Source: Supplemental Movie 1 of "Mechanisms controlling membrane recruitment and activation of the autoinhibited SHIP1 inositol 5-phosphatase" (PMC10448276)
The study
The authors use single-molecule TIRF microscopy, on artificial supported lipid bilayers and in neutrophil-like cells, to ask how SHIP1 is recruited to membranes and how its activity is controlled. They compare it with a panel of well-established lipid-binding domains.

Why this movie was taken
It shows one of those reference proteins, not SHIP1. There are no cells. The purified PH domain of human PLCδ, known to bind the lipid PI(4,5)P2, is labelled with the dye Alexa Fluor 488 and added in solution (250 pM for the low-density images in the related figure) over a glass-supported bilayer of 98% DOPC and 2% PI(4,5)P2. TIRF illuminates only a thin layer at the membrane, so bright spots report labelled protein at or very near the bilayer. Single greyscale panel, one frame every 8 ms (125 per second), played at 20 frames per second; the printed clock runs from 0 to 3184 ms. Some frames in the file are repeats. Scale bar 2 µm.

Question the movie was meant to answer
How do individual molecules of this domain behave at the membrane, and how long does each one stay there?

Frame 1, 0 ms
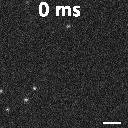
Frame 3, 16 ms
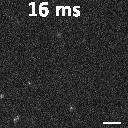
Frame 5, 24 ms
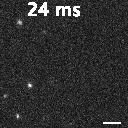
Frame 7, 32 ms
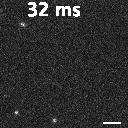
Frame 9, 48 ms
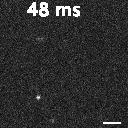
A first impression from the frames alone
Domains seem to reappear nearby about ten times more often than simple release and rebinding through solution would allow. From the notes: a loss is followed 8 ms later by an arrival 0.6–2 µm away 145 times, against about 27 expected by chance, and the signals at these jumps are dimmer than usual. The arrival rates in the notes sum to roughly 250 arrivals in the movie, so the excess is close to half of all losses. Inference: at 250 pM (not confirmed for this exact movie) solution holds about 0.15 molecules per µm³. The early rate of 15 arrivals per 100 ms over about 196 µm² then gives a visible capture velocity near 5 µm/s. For a small free protein diffusing at an assumed 100 µm²/s, the chance of recapture within 8 ms of release is only about 5%. Removing the jumps from the arrivals makes capture slower still and the gap larger. Plain hopping therefore does not fit easily. Either many encounters with the lipid are too short to be seen, so true capture is much faster, or the domain keeps a loose, fast-moving surface state between firm PI(4,5)P2 grips, or the linking has turned some blurred single tracks into pairs.

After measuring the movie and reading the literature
Lipid-binding domains seem to hop and land nearby
In one movie, about a quarter of the lipid-binding domains that vanish from an artificial membrane seem to reappear 0.6–2 µm away 8 ms later, most simply because they leave, diffuse briefly in solution and are recaptured, although that cause was modelled and not tested.

The mechanism cannot be tested in this movie: dilution, viscosity, salt and faster imaging need new experiments. What is seen is a real excess of nearby reappearance, in one movie of one bilayer.

After removing repeated exposures I found 799 spots and 430 losses. An arrival 0.6–2 µm away followed 8 ms later 146 times, against 38 expected: about 108 of 430 losses, 25% (20–30%), positive in 20 of 20 time blocks and gone by 40 ms. Requiring a track on both sides leaves 33 pairs against 5. A stricter linker keeps 73 against 20 jumps beyond 1 µm. The reader's 'half of losses' is too high, and the dimness is shared by spots in mostly chance pairs.

Ordinary sliding fails: simulated molecules at 1.5–4 µm²/s, passed through the same detector and linker, give at most 0.04 per loss. After a jump, the next step looks like that of a fresh arrival, so no fast state outlasting a frame is evident.

The reader judged plain hopping about tenfold too weak. With a capture velocity of 6 µm/s that holds: simulation gives 0.017. But 150–1000 µm/s gives 0.19–0.27, around the observed 0.25. Grp1 and TAPP1 arrivals at nominal 1 pM imply about 100 µm/s or more, and the authors' on-rate assumption for SHIP1 about 460 µm/s. These are inferences from other proteins. They favour the reader's first alternative, faster true capture.

Three results count against it. Such capture needs only 11–28 pM active labelled protein, not 250 pM. Matching hop models make too few long tracks (0–1% against 6%) and dimmer spots. The real 1.5–2 µm bin is somewhat fuller than modelled. A loose surface state at 20 µm²/s is too short-ranged, but 40–60 µm²/s was not excluded and made more long tracks. I therefore give plain hopping 70% and a loose state 20%.

Repetition is not established: SHIP1 at 12 ms shows a smaller, ambiguous excess, and two 50 ms movies cannot test it.

The passages and figures I read report PLCδ dwell, not rebinding. Its dwell histogram seems to omit one-frame events, which are 64% of my tracks; I did not recompute the 24 ms.

Hopping is known for C2 domains on bilayers, for PTEN in cells and, as cited there, for PH domains. Only this protein, sampling rate and jump fraction are new.

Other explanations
1. Loose, fast-moving surface state lasting under about a frame between firm grips: about 20%. Now simulated. At D = 20 µm²/s it is too short-ranged (13–21% of losses at 0.6–0.8 µm, 0.1–0.7% at 1.5–2 µm; real 7.1% and 5.9%). At D = 40–60 the range fits better and, unlike plain hopping, 3–4% of tracks reach 5 frames (real 6%), but totals were too high (0.35–0.37; return probability not tuned). Not excluded; at such D it is nearly free diffusion. Electrostatic jumps were proposed for the GRP1 PH domain (quoted).
2. Linker splitting ordinary diffusion: under 3%. No-hop runs give at most 0.04, and 73 vs 20.3 pairs remain at 1–2 µm with a 1.0 µm linker.
3. Noise, repeats or bunching in time: under 3%. Repeats removed, density-matched null, 33 vs 5.2 with tracks on both sides.
4. Blinking or detection gaps: minor; a blink does not move a molecule 1–2 µm in 8 ms at D about 2 (inference).
5. A separate, persistently fast subpopulation: about 4%; jumpers do not keep jumping more than fresh arrivals.

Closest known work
PMC4671060 (opened): nearest. C2 domains on supported bilayers by single-molecule TIRF make long jumps through the bulk, with D about 2 µm²/s and molecules seen dim at old and new sites in one frame. Differs: C2A on PS at 20 frames/s. It states that Knight and Falke saw PH domains dissociate and quickly rebind on supported bilayers; that original was not found or opened.
PMC4161299 (opened): PTEN hopping in living cells by a similar loss-then-nearby-arrival statistic; describes GRP1 PH 'electrostatic jumps'. Differs: other protein, cells.
PMC3406000 (abstract opening only): simulated GRP1 PH electrostatic search.
Left as new: only the case, PLCδ PH on PI(4,5)P2 sampled every 8 ms, with a rate (about 25% of losses). Searches found no direct report in the open collection.

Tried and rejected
Single-speed diffusion tail; repeated frames; a fast state lasting over a frame; dimness as a jump signature; loose surface state at D = 20. Movies S2 and S3 at threshold 16 were swamped by noise spots and redone at 26 and 32. A long-lag null that ignored falling density was replaced. Not fitted: mixed dwell times, or loose-state return probability.

